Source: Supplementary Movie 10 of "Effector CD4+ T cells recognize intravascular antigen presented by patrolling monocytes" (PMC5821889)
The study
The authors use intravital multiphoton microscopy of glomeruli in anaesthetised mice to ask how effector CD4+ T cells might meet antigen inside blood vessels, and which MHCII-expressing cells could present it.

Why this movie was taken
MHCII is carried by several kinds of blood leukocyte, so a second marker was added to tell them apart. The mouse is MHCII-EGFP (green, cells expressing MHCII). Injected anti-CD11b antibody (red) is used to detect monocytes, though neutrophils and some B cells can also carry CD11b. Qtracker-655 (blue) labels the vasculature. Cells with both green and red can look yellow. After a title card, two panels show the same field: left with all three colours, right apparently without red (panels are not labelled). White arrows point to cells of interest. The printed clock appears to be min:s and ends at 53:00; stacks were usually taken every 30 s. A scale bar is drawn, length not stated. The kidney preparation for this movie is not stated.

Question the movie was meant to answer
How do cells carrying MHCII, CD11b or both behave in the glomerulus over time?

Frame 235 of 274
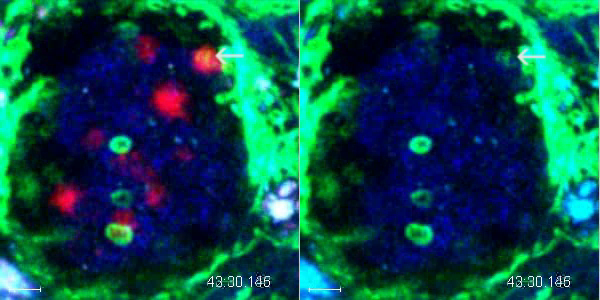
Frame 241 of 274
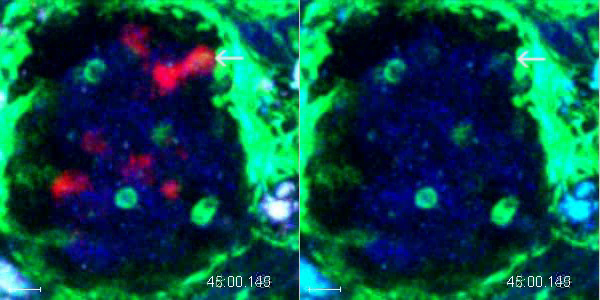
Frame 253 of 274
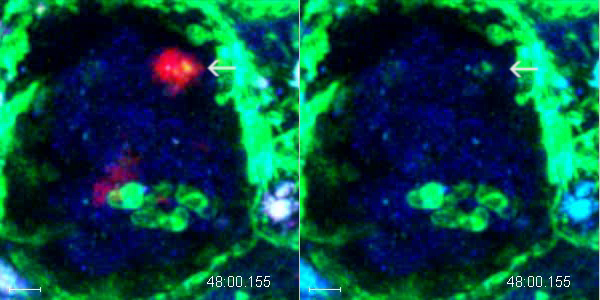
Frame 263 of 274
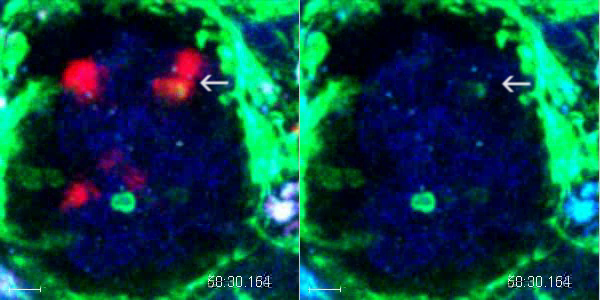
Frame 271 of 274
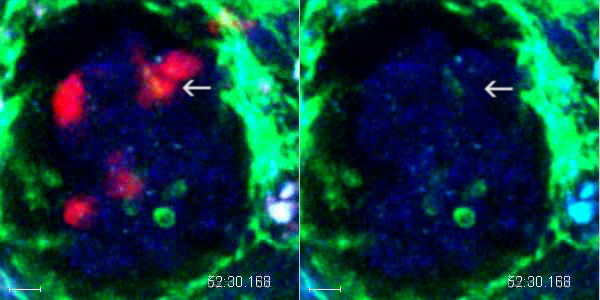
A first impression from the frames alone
A brief jam of about six MHCII+ CD11b-negative cells forms and clears in a few minutes. Seen: a tight pair at 45:00 grows to at least three cells at 47:00 and about six in a curved double row at 48:00. The cells are scattered as separate rings at 49:00 and largely gone at 49:30, while the CD11b+ cells remain. Inference: one capillary loop probably lost flow for a short time, or was blocked and then reopened, since clean separation argues against firm adhesion between cells. A stalled loop would greatly lengthen meetings between MHCII+ cells and T cells without any change in adhesion molecules.

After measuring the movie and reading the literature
Brief pile-up of immune cells in kidney capillaries
Once in a 53-minute movie of one mouse kidney filter, about five to seven immune cells, probably B cells, piled up in one corner over roughly four minutes and mostly dispersed within about a minute; whether blood flow stopped there was not measured.

What was not tested comes first: blood flow. It cannot be read from 30-s projected stacks, and two proxies gave no support. Tracer between the cells dipped erratically and stayed lowish after they had left; blue texture did not change. The stalled-loop claim is therefore unproven, and it rests on one event in one glomerulus.

The pile-up itself is real. Two MHCII+ cells without CD11b enter the lower right of the tuft at 44:00, form a pair and hardly move until 46:30 (overlap 0.72-0.78 between stacks). Others join. Measured as area against isolated cells, the box holds 2.1 cell equivalents at 46:30, 4.9 at 47:30, 4.0 at 48:30, 1.8 at 49:00 and 1.0 at 49:30; before 43:30 it never exceeded 1.9. Stacks are distinct and the field is stable.

Three details of the first account change. The pile begins about a minute earlier. It lies about 75 px to the right of the round single cell. Clearing is not final: a second row of about four cells crosses the strip at 50:00 and all but one are gone by 50:30.

A temporary local hold-up fits best, narrowly: a stationary pair comes first, growth is stepwise and spreads away from it, and release is fast. Yet spreading alone would shift the centroid, and the rise just to the left is intermittent and partly a resident cell. Coincidence is a close rival. The paper gives these cells, mostly B cells, stays under 10 min, so each stay is ordinary, and clean release does not exclude adhesion. With independent arrivals, five or more together has a 4-7% chance at the preceding occupancy and 10-19% at a slightly higher one; six or more is about 2% or less. The event was picked by eye, and the box measure peaked just under five. Projection of ~150 um stacks means several loops may be superimposed. A CD11b+ cell beside the pile dims as it clears, but nothing places it downstream.

No group of five or more touching cells appears in 3 of 3 measured other movies (5, 6 and 9); Movie 7 was not inspected. The parts of the paper read do not mention the event, and no Fig. 6c panel falls in its window. A reviewer raised occlusion and flow in general. Cells blocking glomerular capillaries are known in Alport mice and transient leukocyte stalls in brain. Longer T-cell meetings are untested: T cells are not labelled.

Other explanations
1. Coincidence of ordinary short-term adherent cells at a favoured spot, with a small burst of arrivals; about 35%. For: source dwell is under 10 min for CD11b- MHCII+ cells and ~8 min for static B cells, so each stay is ordinary; P = 0.04-0.19 for 5 or more; other bursts at 26:00 and 50:00. Against: 6 or more is rare in the model; most leave within one or two stacks.
2. Separate loops at different depths that only look joined in projection; about 15% as sole explanation, likely contributing. For: ~150 um stacks, 6 um steps; group ~30 x 16 um if the bar is 10 um, wider than a ~7 um capillary, with a hollow double row. Against: does not explain the rise in number.
3. A ready-made clump arriving from blood; under 5%: growth is stepwise and cells separate.
4. A CD11b+ cell as plug; about 5%. A small CD11b+ cell at (170-177,189) from 45:00 to 47:00 dims from 190 to 112, then 84 and 44 by 49:00 as the pile spreads and clears (the automatic track may jump after 47:30). It lies ~30 px away, with depth and flow direction unknown.
5. Drift, focus or splice artefact: rejected. Laser or anaesthesia effects: cannot be tested.

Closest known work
PMC8765042 (opened), nearest for kidney: intravital glomeruli in Alport mice, with microthrombi and unlabelled single cells sticking to capillary walls and blocking flow. Same: cells obstructing glomerular capillaries in vivo. Differs: disease, distended capillaries, unidentified single cells, flow measured by line scan.
PMC8962364 (opened), nearest for mechanism: transient capillary stalling with leukocyte plugging in brain; flow imaged there.
PMC5821889 (source, opened): short retention of the same cells, reported per cell.
PMC10909409 (opened): static and crawling monocytes and neutrophils in uninflamed glomeruli; no pile-up in passages read.
Abstract only: PMC13334891, PMC8754422, PMC11537984 (brain stalls), PMC12077900 (lung).
Left as new: one unquantified-flow example of several MHCII+ CD11b- cells grouping and dispersing in an uninflamed glomerulus. Searches 27-31 and 38 found no report of it in the open literature.

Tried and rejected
Tracer dimming as a flow marker: does not follow the jam. Blue texture correlation: no change and no positive control, so uninformative. CD11b+ cell as downstream plug: neighbour found, position and timing do not establish it. Tuft-wide surge: the upper tuft averages near baseline at 46:30-48:30, although it had 1.8 at 46:30. First jam mask cut out the long stayer's site and was replaced; the red and tracer box of a check used that mask too. Red-cell shadows: not resolvable at 30 s per stack.

